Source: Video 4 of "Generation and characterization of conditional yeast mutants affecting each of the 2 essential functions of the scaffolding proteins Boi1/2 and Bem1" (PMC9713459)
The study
The authors tag Boi1, Boi2 and Bem1 in living budding yeast (Saccharomyces cerevisiae), follow where they are and how they behave, and make conditional mutants to investigate what they do. Earlier work had linked Boi1/2 to cell polarity and to exocytosis, the fusion of secretory vesicles with the plasma membrane.

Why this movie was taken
It compares Boi2 with secretory vesicles in otherwise wild-type, untreated haploid cells. Boi2 carries mNeonGreen (Boi2-mNG); mScarlet-Sec4 marks secretory vesicles. Live spinning-disk confocal; the matching figure used a single plane at the bottom of the cell and 50 ms exposure per channel. Three panels show the same field: two single channels in grey, then the merge in green and magenta. The panels are unlabelled; from the merge, the left is the green channel, presumably Boi2-mNG, and the middle the magenta channel, presumably mScarlet-Sec4. 250 frames, about 0.32 s apart by the printed clock, covering about 80 s. Scale bar 2 µm.

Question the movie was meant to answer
How do the positions of Boi2 and of Sec4-marked secretory vesicles relate to each other over time in a growing cell?

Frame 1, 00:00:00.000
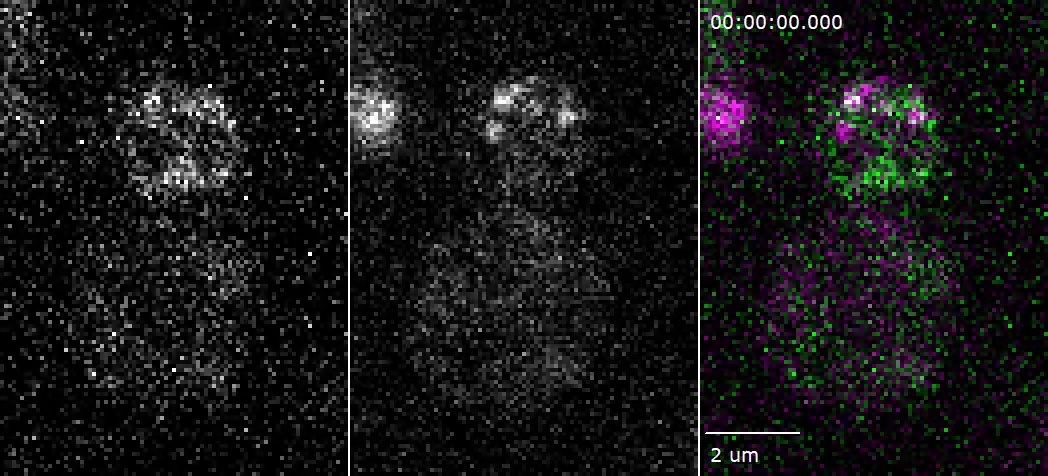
A budding yeast cell grows by sending secretory vesicles into its bud. In known biology, the myosin-V motor Myo2 carries vesicles along actin cables, and the Rab GTPase Sec4 on their surface helps recruit the exocyst, which tethers them to the plasma membrane before SNAREs fuse them. Boi2 is a cortical scaffold that binds membrane lipids and polarity proteins such as Bem1 and Cdc42, and earlier work ties Boi1/2 to the fusion step. The movie asks whether Boi2 travels with vesicles or occupies membrane where they arrive.

Here a mother cell carries a bud about 2.5 µm across, so secretion is well under way. Both proteins are enriched in the bud over the mother, as expected for polarized delivery. Sec4 is concentrated in a few bright foci in the distal half of the bud, probably vesicle clusters rather than single vesicles, with diffuse signal in the mother. Boi2 spreads more widely, in patches around the bud's outline: some overlap the distal Sec4 foci, but a strong patch on the neck-facing side has little Sec4. Overlap is therefore partial, suggesting Boi2 is not simply vesicle cargo. A neighbouring cell at the field's edge holds a dense Sec4 cluster with little Boi2, though it may lie at a different focal height.

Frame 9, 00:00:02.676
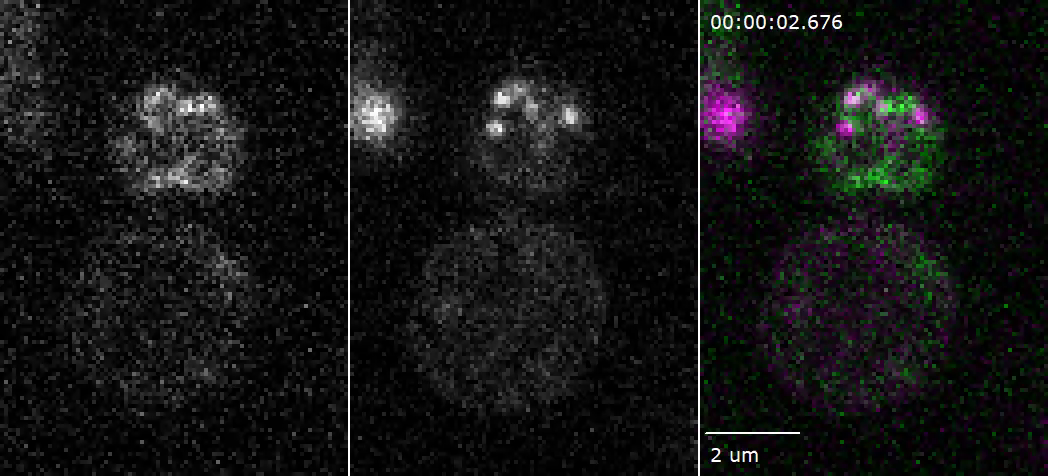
The bud holds its vesicle clusters in place while Boi2 rearranges slightly around them. The brightest Sec4 foci in the distal half barely move over 2.7 s. In other work, Myo2 carries vesicles at a few µm per second, fast enough to cross this bud in about a second, so these foci are probably not in transit. Tethered vesicles awaiting fusion, or vesicles retained by motors near cable ends, would both fit, and no focus clearly disappears as fusion would predict.

Boi2 stays anchored to the same broad regions, but its compact neck-facing patch spreads into a lower, wider band, and its distal signal resolves into a hook and a short bar. Some sharpening reflects falling image noise. The bar meets a Sec4 focus at its end, while another Sec4 focus has little Boi2, which strengthens the case for a membrane scaffold beside arriving vesicles over one riding on them.

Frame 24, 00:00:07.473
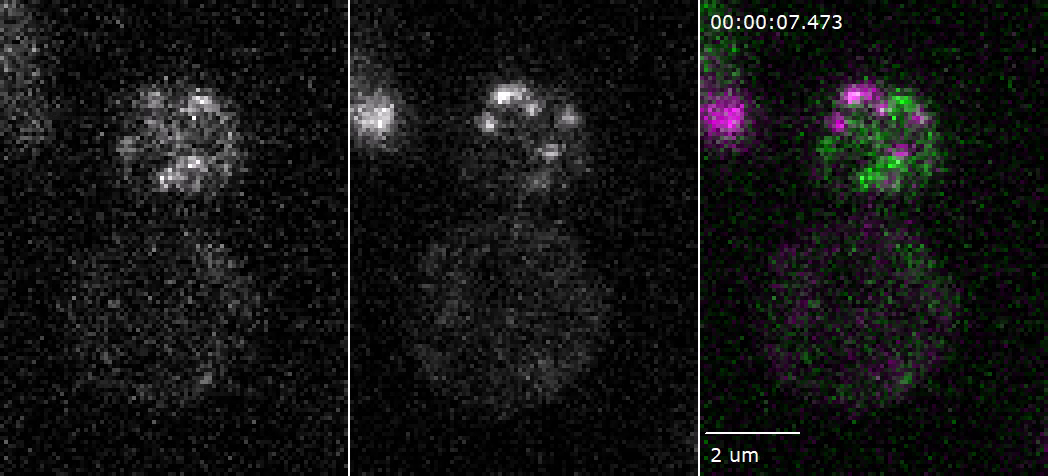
The bud gains vesicle signal in its middle and beside the neck while Boi2 regroups over several seconds. A new Sec4 focus appears in mid-bud by 3.3 s, shifts slightly and is still there at 7.5 s. The brief arrival and long stay suggest a vesicle or small cluster held after delivery, though no approach from the neck is visible and it could have entered the focal plane from above. A weaker Sec4 focus gathers by about 6 s on the edge of Boi2's neck-facing patch.

Boi2 has occupied that neck-facing region since the start, and it now draws its band into a compact oblique patch whose upper end touches the mid-bud focus. At least at the weaker site, then, vesicles collect on membrane where Boi2 was already dense; at the mid-bud site Boi2 reaches the vesicles by changing shape. At the distal edge the two diverge: Sec4 foci consolidate into a brighter cluster as Boi2's hook thins and fades beside them. The other distal Sec4 focus dims late, so fusion of some vesicles is possible, but so is movement out of focus.

Because this is probably a plane near the bud's lower surface, Boi2 patches inside the outline are likely cortical too.

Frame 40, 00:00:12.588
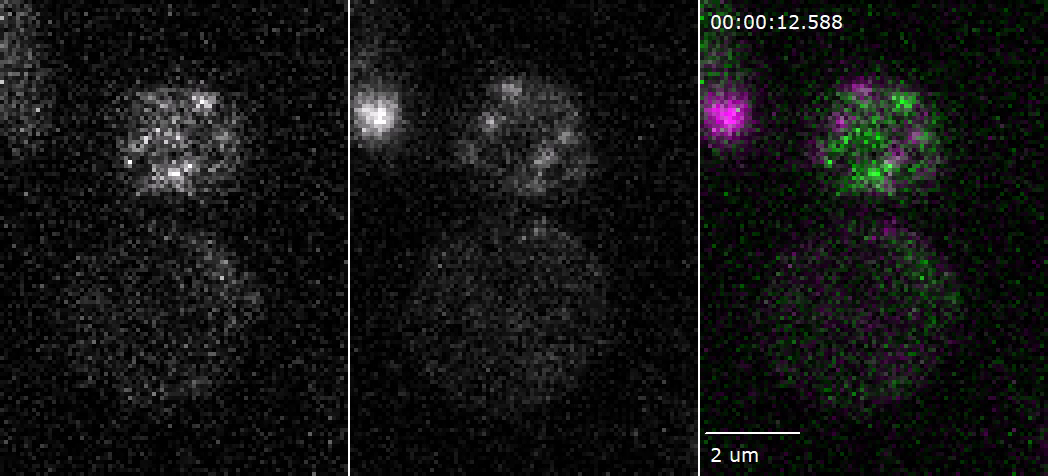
The bud loses much of its focused vesicle signal while Boi2 stays put. Sec4's distal foci hold their positions for several seconds, then dim one after another: the flank and tip foci begin to fade after about 10.5 s, the other two after 11.6 s, and two are no longer distinct by 12.6 s. Abrupt loss from a stationary focus is what fusion would produce, but vesicles leaving the plane would look similar. Boi2's cortical pattern and the neighbour's Sec4 cluster keep their brightness, which argues against bleaching or a large focal shift.

The mid-bud focus gives way to one about 0.4 µm nearer the far flank, the side away from the neighbouring cell, by 10.0 s. That flank focus slides back inward and toward the neck by about 0.6 µm between 11.3 and 12.6 s, forming an oblique streak at the end of Boi2's neck-facing patch. The streak is therefore probably vesicles already in the bud rather than a new delivery. The move is several times slower than Myo2 transport at about 3 µm per second (PMC9671497), so the vesicles may be drifting or exchanging tracks.

Boi2 keeps a compact distal spot and its neck-facing patch throughout, with finer spots flickering between them. Its persistence as neighbouring Sec4 fades supports a membrane scaffold that outlasts individual vesicle visits, although the Sec4 loss itself remains ambiguous.

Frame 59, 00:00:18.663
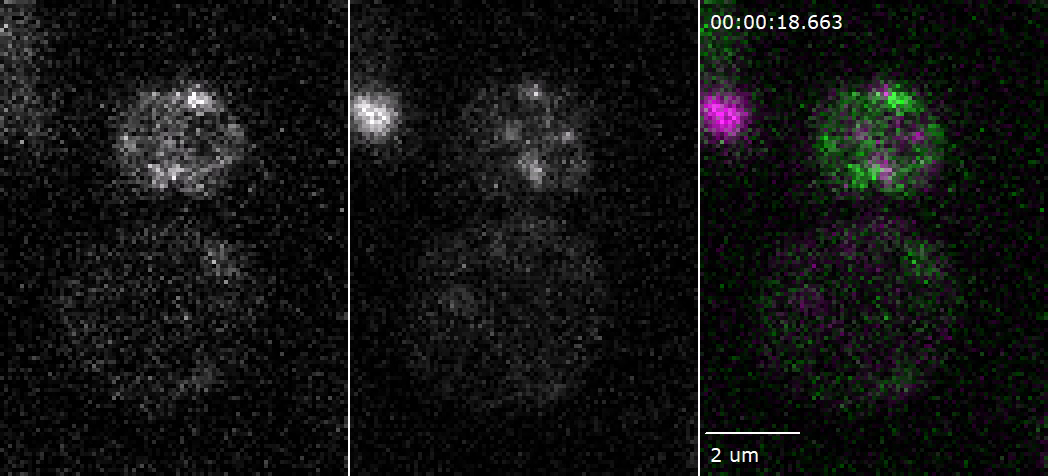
The bud refills its vesicle sites, and Sec4 now comes closer to Boi2's two strongest patches. The oblique Sec4 streak near the neck gathers into a compact focus by 13.5 s, moves onto the edge of the neck-facing Boi2 patch by 14.5 s, and stays beside and partly over it to 18.7 s. That patch had little Sec4 at the start, so Boi2 can mark membrane before Sec4 collects there. In other work one yeast vesicle stays tethered for only about 5 s before fusing, longer when all Sec4 is tagged, and longer-lived foci are explained by hot spots where vesicles tether one after another (PMC9671497). This focus could be one slow vesicle or several sharing a site.

At the distal edge, Sec4 spreads into a short bar around 15.5 s, then condenses about 0.6 µm closer to the Boi2 spot, which itself barely moves. Lateral movement, or loss of one vesicle cluster as another arrives, would both fit. Vesicles along the far flank brighten from 15.5 to 17.7 s, then fade with little Boi2 beside them. That matches the earlier report that many, but not all, vesicles tether at Boi2 puncta. Fusion there remains unproven.

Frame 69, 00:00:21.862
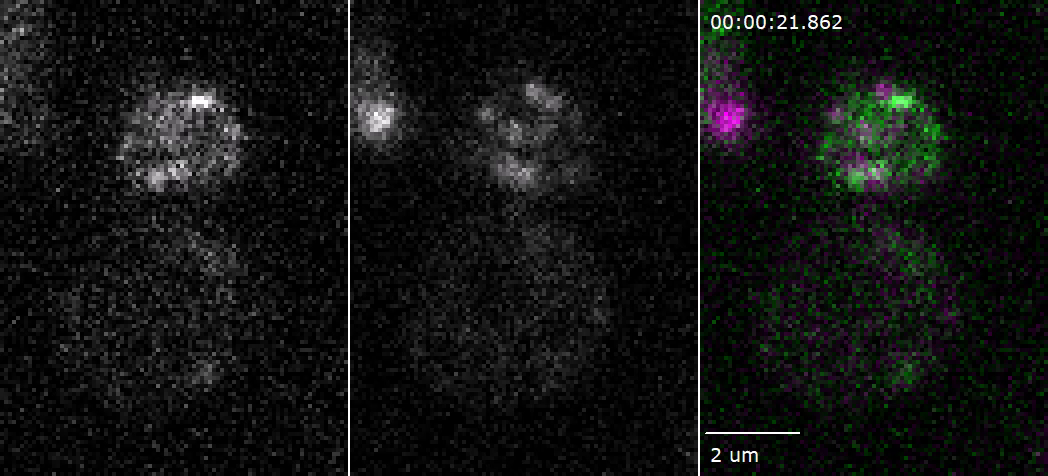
The bud keeps redistributing vesicles among several sites, and Sec4 now reaches both strong Boi2 patches. A focus appears by 19.3 s on the previously sparse flank and is still there 2.6 s later, which fits a quick delivery followed by retention, though entry into focus is possible. The opposite flank's focus fades by about 20 s. Signal then reappears farther along that edge, and by 21.9 s the distal Sec4 focus has a second one beside it, directly over the Boi2 spot. Vesicles may have slid along the cortex, but separate loss and arrival fit equally well.

Near the neck, the compact Sec4 focus broadens after 20.9 s to cover more of the Boi2 patch. Boi2 itself varies only in outline and keeps both sites, so this new overlap probably comes mainly from vesicles redistributing. That supports Boi2 marking places vesicles visit, although the mid-bud and new flank foci persist without comparably strong Boi2.

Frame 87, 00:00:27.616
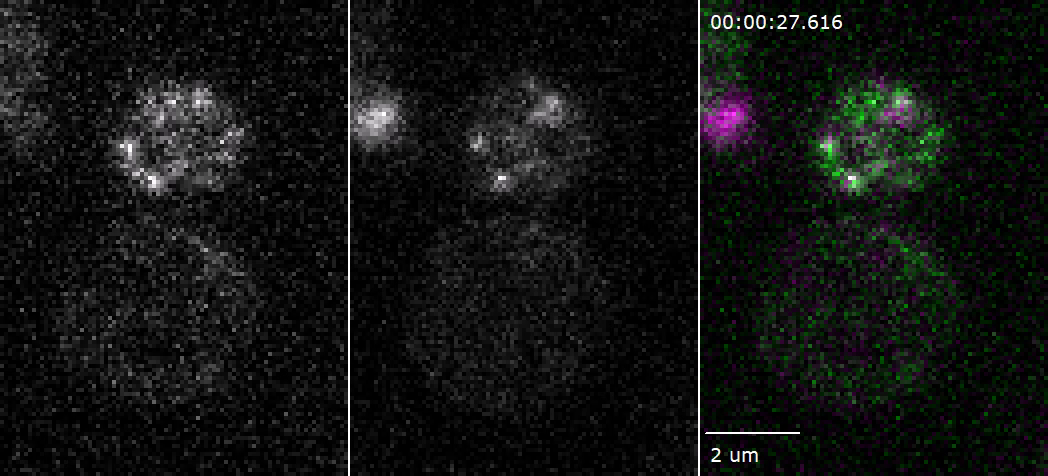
The bud now brings Boi2 and vesicles together most clearly at two sites, and Boi2 proves more dynamic than a fixed mark. Near the neck, Sec4 briefly resolves into two foci, and by 25.7 s both it and Boi2 are brightest in a compact spot at the end of the earlier patch nearest the flank that faces the neighbouring cell. Sec4 weakens into a streak at 26.7 s, then a compact focus returns at 27.6 s, while Boi2 stays bright. That fits repeated vesicle visits to a lasting Boi2 site, although focal flicker could also contribute.

Along that neighbour-side flank, the earlier Sec4 focus is gone by 22.8 s and another appears at about 25 s, 0.8 µm nearer the neck. Boi2 had already built most of its patch at this spot by 22.8 s, two seconds before any vesicle signal rose there, and it strengthened further once Sec4 arrived. Here Boi2 clearly came first, as expected if it prepares membrane for tethering. Distally, Boi2's spot spreads into weaker puncta by 27.6 s as Sec4 brightens nearby, so abundant Boi2 and vesicles need not rise together. My earlier emphasis on Boi2's persistence needs limiting: its clusters also reorganize over seconds.

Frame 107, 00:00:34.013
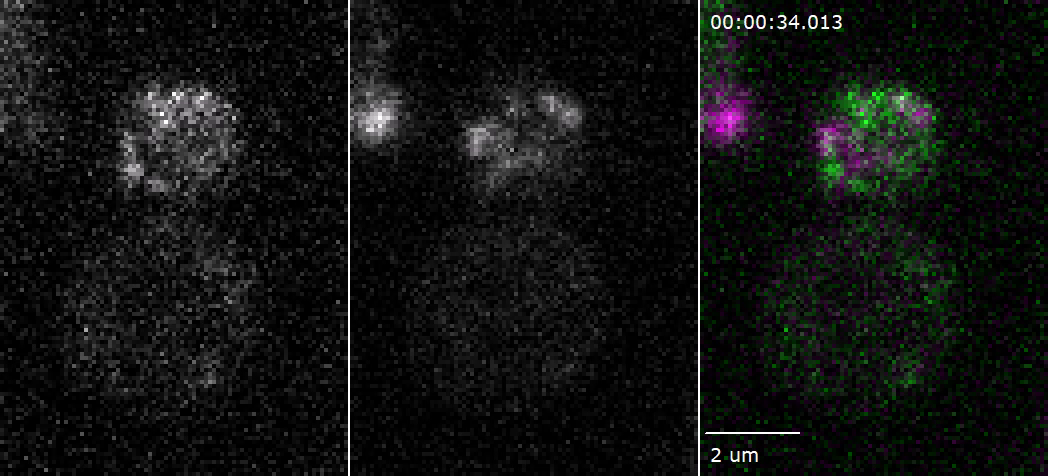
The bud dismantles its shared neck-side site, and Boi2 leaves before the vesicles do. Boi2 falls steadily there from 28.3 s and is largely gone by 29.9 s, while Sec4 still holds about nine-tenths of its 28.6 s brightness at 30.2 s. The vesicle focus then loses more than half its signal within about a second, by 31.1 s, with little movement first. That abrupt loss from a stationary focus is what fusion would look like, though exit from the plane cannot be excluded. If it was fusion, the vesicles no longer needed a dense Boi2 cluster beneath them at the end; Boi2 does not always outlast the vesicles it meets.

Along the neighbour-side flank, Sec4 persists and broadens by 34.0 s. Boi2 there fades after about 31 s and is strongest nearer the neck, so by 34.0 s its brightest patch lies about 0.6 µm from the Sec4 cluster. Boi2 probably shifted or reassembled along the cortex without taking the vesicles with it.

Distally, Sec4 shrinks to one small focus over part of Boi2, then extends toward the far flank from 33.0 s. Strong Boi2 remains beside it with little Sec4, which again separates local Boi2 abundance from vesicle occupancy. The bud's overall Sec4 signal, at its lowest so far around 32 s, begins to climb again.

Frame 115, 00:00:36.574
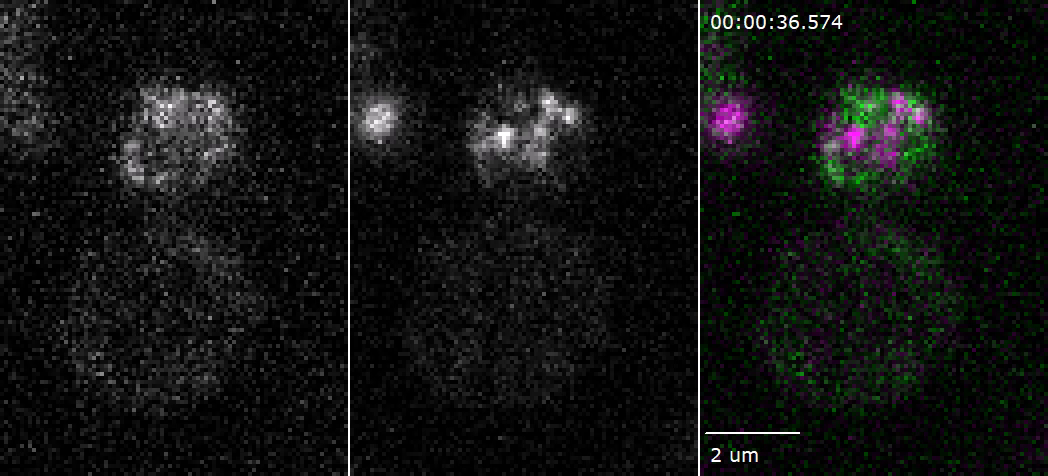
The bud takes in a pulse of vesicle signal and gathers much of it deeper in the bud, in a region poor in Boi2. Its overall Sec4 has risen by about 40% since 32 s, while the mother's diffuse Sec4, the neighbour's cluster and the bud's own Boi2 stay nearly level. New vesicles therefore probably reached this plane, from the mother or from other levels of the bud. The neighbour-side flank focus gains a partner on its inner side by 34.3 s, then gives way at 35.3 s to a broad haze across mid-bud. A compact focus condenses there by 36.6 s, about 0.4 µm inward, so old and new vesicles may be mixing before they refocus. This is not the clean disappearance expected from fusion.

Boi2 keeps its arc along the flank and toward the neck, but builds no matching patch under the new focus. Those vesicles may be held by motors or actin just above the cortex, rather than tethered at a Boi2 site.

Distally, the Sec4 extension sharpens into two stable foci beside and partly overlapping Boi2, and by 36.3 s fainter foci chain inward from them. Boi2's distal patch tightens around 35.3 s, then broadens while the vesicles stay focused, so the two again reorganize independently.

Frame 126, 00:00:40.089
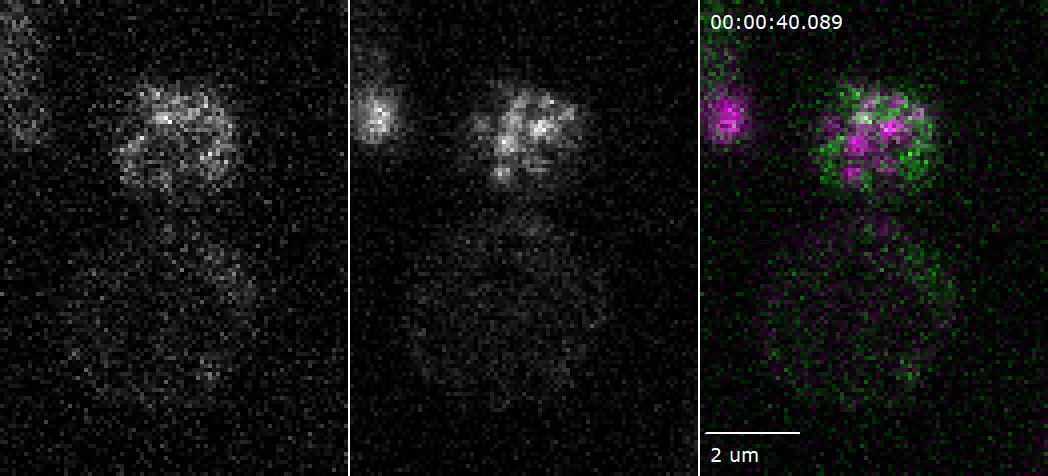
The bud keeps its mid-bud vesicles moving through a Boi2-poor interior while Boi2 surrounds them as a broken ring. The compact Sec4 focus stretches by 37.2 s into a bar nearly 1 µm long, then concentrates toward the opposite flank by 37.9 s, about 0.6 µm from where it began. That net shift is slower than known Myo2 transport, so vesicles probably wandered or changed actin cables, although loss and arrival could look similar. The focus held its place only briefly, so my "held" vesicles look more mobile than tethered.

The cluster turns diffuse by 38.5 s. Two vesicle foci at the distal edge stay put until about 38.8 s, then weaken as several foci form farther inside by 40.1 s, including one toward the neck, just inside Boi2's flank patch. Fusion could explain the distal loss, but regrouping is equally plausible.

Boi2 retains its distal patch and flank arcs without following these movements. Faint Sec4 spreads over the distal Boi2, so they partly overlap there.

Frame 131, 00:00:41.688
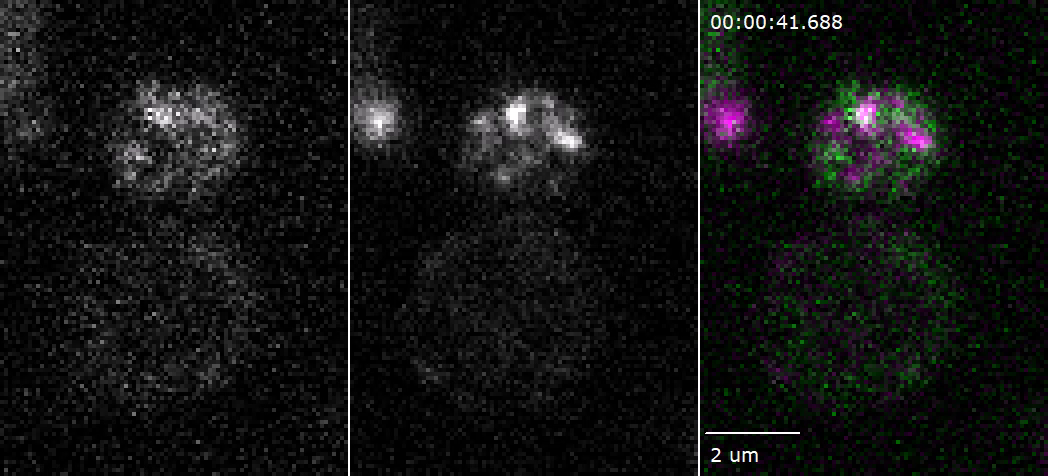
The bud moves vesicles from its interior back toward the cortex, and one cluster settles on an existing Boi2 patch. The mid-bud Sec4 focus smears into a bar by 40.4 s, and a focus appears at the far flank, away from the neighbouring cell, by 40.7 s, still connected to the bar by fainter signal. The roughly 0.7 µm gap was covered in well under a second. That is compatible with motor-driven transport, although vesicles already near that flank could have merged, or focus may have shifted slightly. The flank focus then brightens and extends inward with no comparable Boi2 patch.

Distally, diffuse Sec4 condenses from 41.0 s into a compact cluster over Boi2's strongest patch. Boi2 was already bright there and only tightens as vesicles gather, so Boi2 again comes first. Boi2 may help hold vesicles, but the flank cluster shows that abundant Boi2 is not needed for vesicles to concentrate.

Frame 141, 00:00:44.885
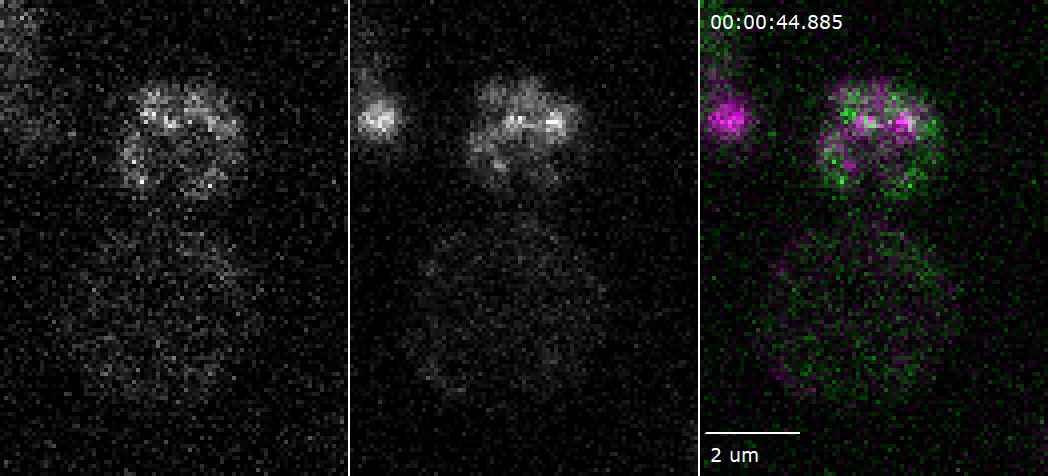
The bud loosens its two main vesicle clusters and draws their Sec4 signal along and inward from the cortex. The distal cluster stretches toward the tip by 42.3 s, then leaves a dimmer compact focus on its inner side, so my earlier "settles" was too strong. The flank cluster spreads along the cortex by 43.3 s and recondenses about 0.5 µm away. This net drift, roughly 0.2 µm per second, is far slower than known Myo2 runs, so vesicles probably shuffled locally or moved with the actin. Dimmer peaks and more diffuse Sec4 fit dispersal, though some fusion or focal loss could be hidden within it.

Boi2 keeps its distal and flank domains but breaks into finer spots, with a clearer interior. By 44.9 s the inner distal Sec4 focus overlaps a Boi2 streak, while the other lies along the inner edge of Boi2's flank arc. A faint Sec4 focus near the neck, seen from 43.3 to 44.2 s, coincides with a Boi2 patch that remains after Sec4 turns diffuse. Boi2 again appears to organize membrane regions that vesicles visit, rather than move with them.

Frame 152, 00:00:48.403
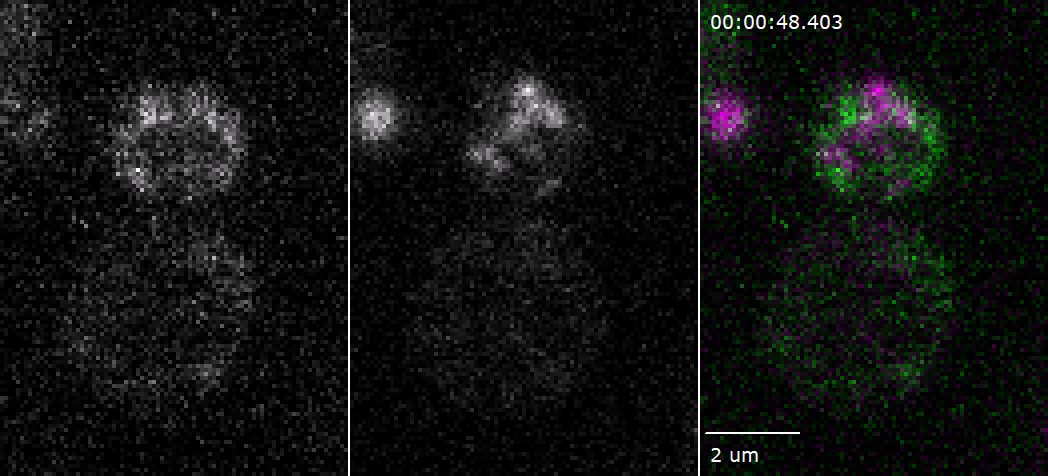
The bud gathers vesicles at its tip and along the far-flank cortex while its inner shared site loses its dense Boi2 and part of its Sec4. A tip focus is distinct by 45.5 s, while the inner distal focus is still bright, so it is probably a separate arrival or cluster rather than that focus relocated. The inner focus dims and spreads toward the neck by 46.2 s, and Boi2's streak there breaks up by 46.8 s, leaving a clearer Boi2 ring. A weaker Sec4 peak is back near the same place by 47.4 s, so some vesicles remain in a spot that Boi2 has largely left.

The bud's overall Sec4 has dropped by about a sixth since 44 s, while the mother's barely changes. Fusion could remove that signal, but the neighbour's cluster also dips and the clearer ring could reflect a slight focal shift.

The flank and tip foci become joined around 47 s, and the tip focus dominates by 48.4 s with a streak running inward through the surviving inner peak. That streak may therefore be residual vesicles rather than a supply line; no single run is visible. The tip focus sits between two strong Boi2 patches, while the flank focus overlaps one. On the neighbour-side flank, Sec4 compacts from 46.2 s and stays just beside Boi2. Vesicles therefore gather within the Boi2-rich cortex without needing its densest patches.

